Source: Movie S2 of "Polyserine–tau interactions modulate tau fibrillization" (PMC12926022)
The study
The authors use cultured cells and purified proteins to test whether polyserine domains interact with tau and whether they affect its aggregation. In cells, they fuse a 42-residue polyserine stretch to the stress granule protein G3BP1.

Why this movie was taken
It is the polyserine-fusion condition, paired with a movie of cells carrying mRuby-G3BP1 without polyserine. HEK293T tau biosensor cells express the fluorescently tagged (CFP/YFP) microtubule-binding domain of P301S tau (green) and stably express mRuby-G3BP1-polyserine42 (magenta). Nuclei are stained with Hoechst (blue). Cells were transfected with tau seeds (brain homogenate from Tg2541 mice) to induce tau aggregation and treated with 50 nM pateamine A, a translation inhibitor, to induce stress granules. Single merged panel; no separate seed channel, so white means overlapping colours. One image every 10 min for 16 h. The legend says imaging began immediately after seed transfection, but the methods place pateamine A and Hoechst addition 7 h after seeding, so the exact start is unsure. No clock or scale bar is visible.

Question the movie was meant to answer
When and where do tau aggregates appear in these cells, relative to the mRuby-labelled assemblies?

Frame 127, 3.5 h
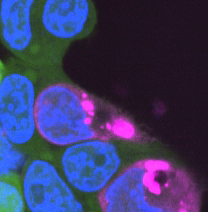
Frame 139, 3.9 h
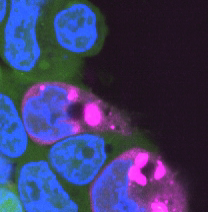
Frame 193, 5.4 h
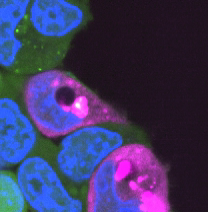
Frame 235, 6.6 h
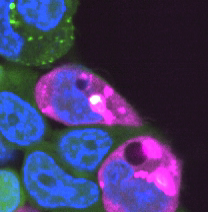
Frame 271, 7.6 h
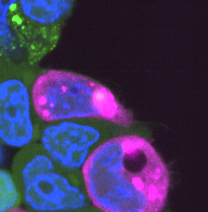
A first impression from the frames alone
Without a visible assembly, tau converts as a cell-wide burst of many puncta, unlike the slow single mass nearby. Frames: this cell has a pair of puncta near 4.1 h, several by about 5 h, many throughout the cytoplasm by 6.6 h, and dense fine puncta plus inclusions by 7.3 to 7.6 h. Over the same hours the upper mRuby-positive cell enlarges essentially one tau mass, which grows until about 12 h. Inference: assemblies may capture tau or small aggregates and limit secondary spread, so polyserine could alter aggregate number as well as location. Seed dose and higher soluble tau in the neighbour are strong alternatives.

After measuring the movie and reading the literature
One cell's scattered tau clumps, probably ordinary variation
One cell without the engineered granules formed dozens of small tau clumps while its granule-bearing neighbour built one mass, but 5 of 6 measured cells lacking polyserine or visible granules also built one mass, and a granule-bearing cell in the paper's supplement is scattered, so granules do not explain the difference.

The test that this idea needs, cells matched for seed dose and soluble tau with and without polyserine granules, cannot be run: the movie has no seed channel and few converting cells. The weaker comparison across the paper's movies came out against it.

What is seen is real. In one mRuby-negative cell green puncta rise from none at 3.5 h to 34 at 8 h, while one mRuby-positive neighbour keeps one or two components and enlarges essentially one (images). The largest component holds 0.35-0.73 of the bright tau area in the first cell and 0.93-1.0 in the second.

Three details of the description change. The "cell" covers two nuclei, of which only the left one loses soluble tau. The spots begin near the nucleus and spread over about three hours beside a growing compact inclusion. And the single mass is not clearly slower: nuclear tau reaches half-loss near 8 h, against about 7.5 h in the punctate cell. Printed figure times are about half of those from 10-min frames, so absolute hours are uncertain.

The inference fails on the counts. Of six measured converting cells without polyserine or a visible assembly, five form one dominant mass: one in S1, one in S8, two in S5 and one in S3. Three of three cells with polyserine granules do so as well. These cells were chosen for clarity, none is a perfect match, and the threshold can miss fine puncta, so a modest shift in frequency is not excluded. Fig. S3B shows the reverse case, scattered puncta in a cell that carries SRRM2 speckles, a polyserine-containing assembly. One earlier argument of mine, that the lower polyserine cell has many foci, did not survive measurement and is withdrawn.

The likeliest account is ordinary variation among cells. Seed number, tau level (about a quarter higher in the punctate cell by nuclear signal), conformer and fragmentation are all untested here. Similar forms are in print: speckled and compact inclusions as strain traits, cytoplasmic aggregates that coalesce, and VCP/Hsp70 effects on inclusion size. The nearest paper, from the same lab, finds aggregates starting with or without polyserine-rich assemblies and growing similarly afterwards.

The source paper discusses where aggregation starts. In the parts read it gives no number of foci per cell, and the punctate neighbour sits uncommented at the edge of Fig. S2A. Fig. S1E finds no significant difference in total aggregation among the lines. What remains new is a time course of one dispersed cell beside one compact cell, which is of low interest.

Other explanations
A. Polyserine assembly captures seeds or small aggregates and limits focus number (about 8%). For: the S2 pair; 3 of 3 assembly cells with one mass; seeds enrich in polyserine assemblies. Against: 5 of 6 without also have one mass; Fig. S3B.
B. Higher seed load in the punctate cell (about 25% as main cause). Not testable in S2. S8, with many labelled seeds, starts in several patches that merge, so load alone need not leave many foci.
C. Higher soluble tau. Starting nuclear green 101 against about 85, roughly 25% more above a background of about 17; Hoechst bleed-through makes this approximate. Possible contributor.
D. Different conformer. Speckled and ordered inclusions are clonal strain traits in tau reporter cells. Untested here.
E. Fragmentation and secondary seeding (VCP/Hsp70). Perinuclear spots precede spread, which fits. Untested.
F. PatA stress or a dying cell. Rounding is clearest late, after the puncta. Unlikely alone.
G. Imaging artefact. Excluded: puncta persist over many independent images.

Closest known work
Nearest: PMC9934293 (passages read), same lab and biosensor: aggregates start at polyserine-rich assemblies or independently and grow similarly after initiation. Same: both kinds of cell in one system. Differs: no focus number per cell in the passages read.
PMC12934672 (passages read): cytoplasmic aggregates form and coalesce into large ones, then perinuclear rings, with VCP-dependent secondary seeding for nuclear aggregates. Differs: no G3BP1-polyserine.
PMC6289568 (passages read): speckled, ordered, thread-like, disorganised inclusions as strain traits. Differs: stable clones, no first-conversion time course.
PMC9894937 (passages read): VCP/Hsp70 affect small and large inclusions and seeds. Differs: no condensate.
PMC12773705 (listing only).
Left as new: only a time course of one punctate cell beside one single-mass cell.

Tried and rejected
Claim in my earlier draft that the lower polyserine cell shows several separate spots: dropped, since its bright area is dominated by one component (0.83-1.0) with 0-2 components. First puncta detector rejected for a baseline of 10-15 false hits. Nuclear tracking lost the upper mRuby and right nuclei and its 'upper mRuby' and 'ctrl' traces jumped cells; not used. A check rows where the window misses the mass or includes a neighbour (S5 left 361, S5 right 601, S3 421 and 481) gave 0.23, 0.75, 0.78 and 0.74 and are excluded after checking the overlays. Its threshold finds only 5-10 of the punctate cell's fine puncta, so it understates dispersion there, and could miss fine puncta elsewhere. A perinuclear chain in a further S2 cell at the lower left edge (15.2-15.8 h) came too late to classify. A search for condensates reducing tau aggregate number found nothing.

